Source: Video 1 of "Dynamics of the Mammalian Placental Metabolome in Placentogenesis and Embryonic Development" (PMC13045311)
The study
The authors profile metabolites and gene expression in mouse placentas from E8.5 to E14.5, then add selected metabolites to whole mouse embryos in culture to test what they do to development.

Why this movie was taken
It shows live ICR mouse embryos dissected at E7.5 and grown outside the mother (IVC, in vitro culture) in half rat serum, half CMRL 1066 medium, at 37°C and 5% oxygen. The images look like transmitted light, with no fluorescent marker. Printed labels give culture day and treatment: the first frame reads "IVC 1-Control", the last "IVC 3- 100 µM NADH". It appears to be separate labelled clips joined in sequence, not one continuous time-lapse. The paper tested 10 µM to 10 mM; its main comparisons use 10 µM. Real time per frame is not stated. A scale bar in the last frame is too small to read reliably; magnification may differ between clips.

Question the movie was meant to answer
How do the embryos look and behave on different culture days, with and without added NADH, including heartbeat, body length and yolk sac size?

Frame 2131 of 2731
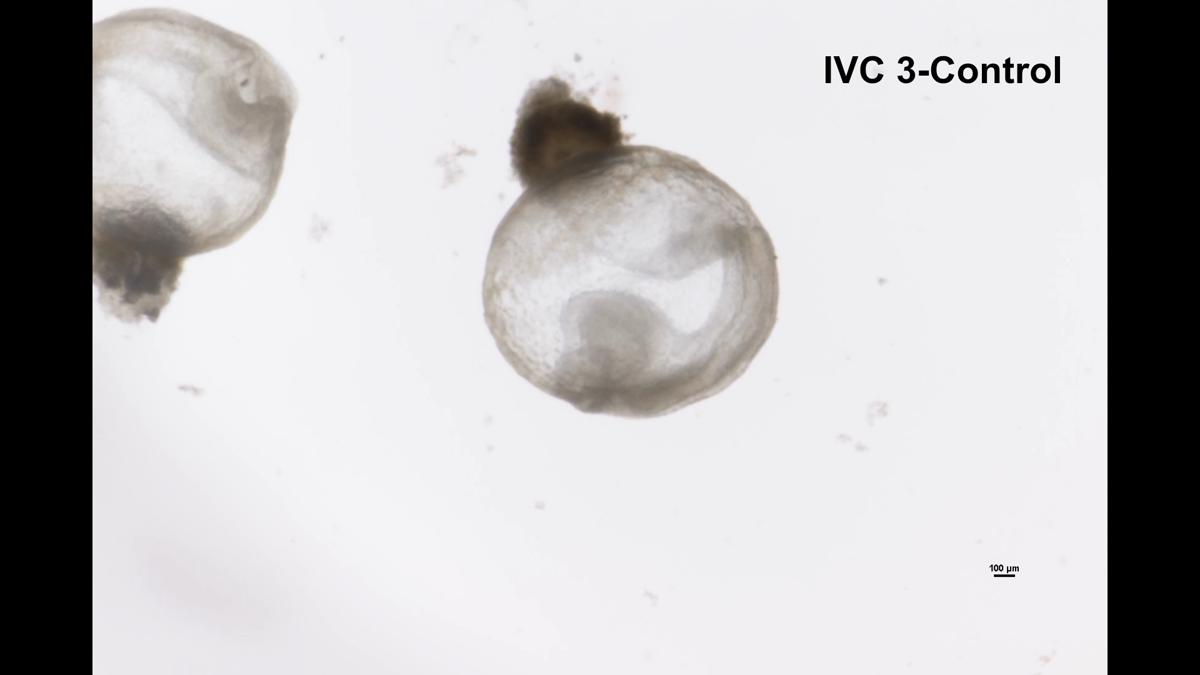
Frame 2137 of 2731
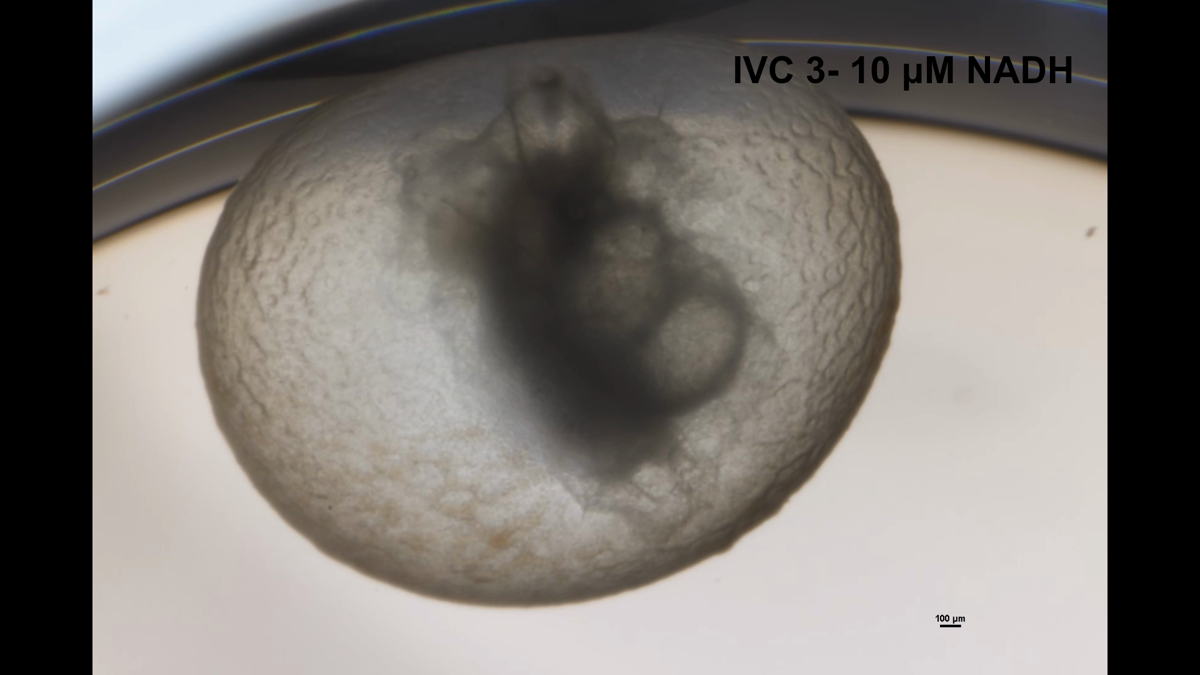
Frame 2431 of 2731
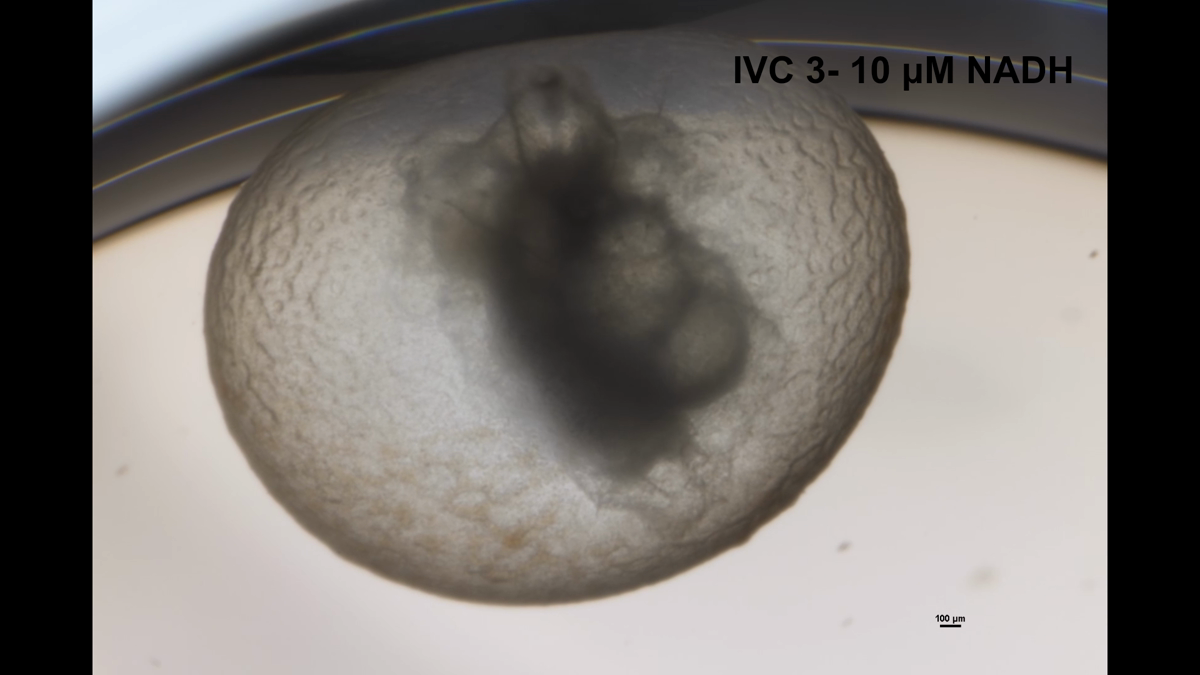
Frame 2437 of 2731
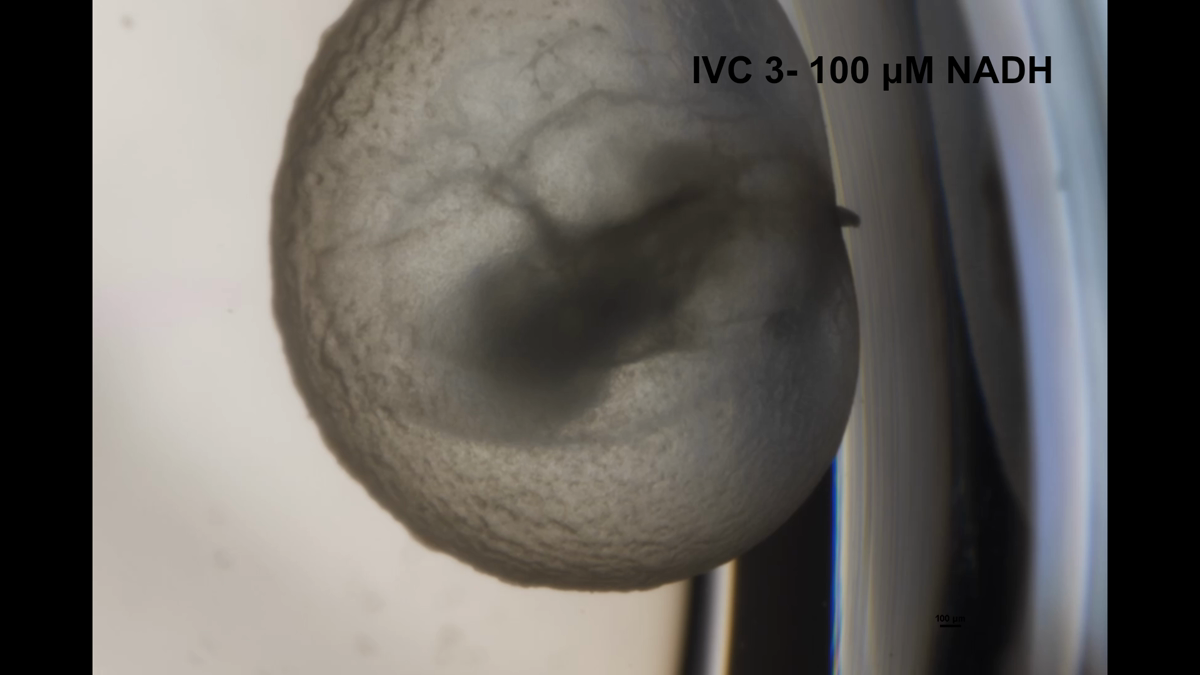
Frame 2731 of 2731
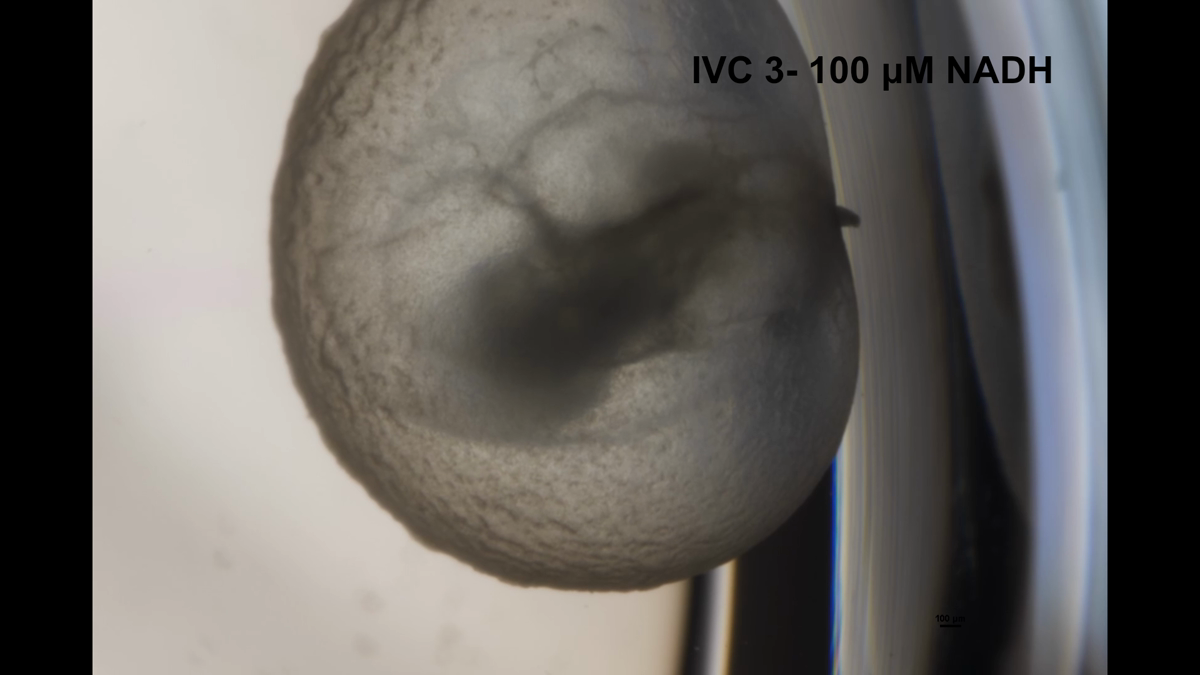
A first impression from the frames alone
Two heart chambers contract in order but in close pairs separated by long pauses. Seen in the earlier dense viewing: the inner chamber narrows before the outer one, the first outer contraction is prolonged, and later beats come in pairs about ten movie frames apart with pauses of about 60. The other eight hearts were read as regular. Established: chamber order reflects conduction from inflow to ventricle. Grouped beats can arise from intermittent pacemaking, conduction block or afterdepolarisation-driven extra beats. Inference: cooling, cardiac overload in a very large conceptus, or altered redox and calcium handling could produce it. The outer chamber is strikingly round and balloon-like, so dilation or pericardial fluid around it is possible.

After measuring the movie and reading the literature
A cultured embryo's heart beats in pairs, then pauses
In one of nine filmed mouse embryo hearts, from an embryo given NADH, both visible chambers beat in close groups of about two and then both stop for several times longer before the next group; the cause was not tested.

One of nine filmed hearts beats in groups. It is the third-day 10 uM NADH embryo, and 0 of the other 8 clips, including 5 with NADH, shows the same pattern. That count gives no support for an NADH effect. Tests that could settle cause or mechanism (electrical or calcium recording, controlled temperature and oxygen, more embryos) cannot be run on this movie.

What is seen: the outer chamber contracts at distinct images 24 and 26, again at 36 and 38, and at 48 as the clip ends; an earlier contraction spans images 10-13. Each image lasts six movie frames, so paired beats are about 12 frames apart and pauses about 60. Two of three complete groups are clean pairs. The first may be two fused beats or one prolonged contraction; the evidence is weak.

The video did not create the pattern by losing frames: drifting debris moves smoothly throughout. A steady fast heart sampled too slowly is a serious rival. The pauses are flat, and no constant or steadily drifting rate separates contracted from relaxed images, although the best fits fail by only two images. Five other clips have interval variation of 1-6%. The remaining three are less certain: one has a missed small beat, one has few images per beat, and one was checked only by its spectrum.

Contraction order is preserved. A bright crescent at the chamber junction, with dimming of the inner chamber, precedes 6 of 6 clear outer onsets, and 4 of 4 when the images used to choose the spot are excluded. In the pauses both chambers are still. If the inner chamber is the atrium, the pauses arise there or upstream, not from block between chambers. Against a simple account, the inner chamber also dims after each complete group (images 14, 27, 39), perhaps passively, perhaps as an unanswered beat, and at image 34 it starts two images ahead. Intermittent pacemaking, exit block and coupled atrial extra beats all remain. Cooling, re-oxygenation or a declining culture are ordinary possible causes, none tested.

Figure 4 plots only beats per 30 seconds and reports no difference; I found no mention of rhythm in the text searched or the supplementary text. Counts cannot show grouping. The nearest paper opened describes missed and prolonged beats in dofetilide-exposed rat embryos, with poor chamber coordination. What is left as new is one example of ordered, paired beats with shared pauses. Verdict: real, not reported in the paper, and a single case of a known kind.

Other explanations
1. Dropped or duplicated frames: rejected. Drifting debris is an independent clock; steps change smoothly through the groups (particle A 8.8, 9.0, 9.0, 9.0 px at images 24-27; 9.6, 9.7, 9.6, 9.8 at 36-39).
2. Steady fast heart sampled too slowly: about 5%. Against: flat pauses; no constant rate, nor a rate with linear drift, separates contracted from relaxed images. The best fits still leave 2 relaxed images inside systole (groups 2-4, constant or drifting), and 4 (constant) or 2 (drifting) for all groups. For: only two images contradict the best fit; a test using only the pauses gave a rate with no contradiction; R2 reaches 0.93 at 0.415 for images 15-48 with a narrow kernel, though 0.39 with a wider one. Undercounting of faster beats inside groups is not excluded.
3. Block between chambers as the cause of the pauses: unlikely (10%), because the inner chamber is still too. A single blocked third beat at each group's end remains possible.
4. Extra beat born in the outer chamber: unlikely (5%); the second beats at 26 and 38 follow crescents at 25 and 37 (2 of 2). Group 1 cannot be judged.
5. Twitch or focus change: unlikely; yolk-sac texture stays 0.88-0.92.
6. One truly prolonged first contraction, as the first reader wrote: 40%; two fused beats 60%, on weak evidence (crescent +1.7 at 12, deeper dip at 13).
7. Dilation or pericardial fluid: not established; lumen about 95-115 px, roughly 0.45-0.55 mm by the scale bar, with no comparable heart to compare.

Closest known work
NEAREST OPENED: PMC5835481, rat embryos exposed to dofetilide, hearts videoed in culture. SAME: irregular rodent embryonic heartbeat seen as chamber motion, with prolonged systoles and missed beats. DIFFERS: drug, later stage, uncoordinated chambers suggestive of AV block; here order is kept and both chambers pause. LEFT AS NEW: only the paired pattern with shared pauses, in one cultured mouse embryo.
PMC3936829 (opened): medaka at 15 C, intervals over twice the shortest; it cites cold-disordered rhythm in chick. Fish, known cold.
PMC7641277 (opened): adult HCN4 knock-in mice with sinus pauses and non-firing pacemaker cells. Adult, genetic.
PMC5059139 and PMC4285868 (opened): early mouse heartbeat onset and interval methods; passages read describe no paired beats.
PMC12905712 (abstract only): sinoatrial Wenckebach gives grouped beats in an adult human.
Chick re-oxygenation arrhythmia and exchanger-knockout burst firing are remembered leads; searches 22, 24, 26 and 31 did not return them, so they are untested.

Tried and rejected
Body registration returned zero shift and a second attempt failed on a software argument; debris was used instead. Fixed-threshold lumen area jumped when regions merged, so brightness was used. A frame-blending test on images 10-13 gave 57-73% contracted weight with residuals 2.6-4.3 and did not separate blur from partial contraction. Seconds could not be recovered: matching other clips to the paper's rates gave roughly 4-9 images per second (inference). My first draft said each clear beat is led by exactly one image and gave a third inner beat little room; a check narrowed both.

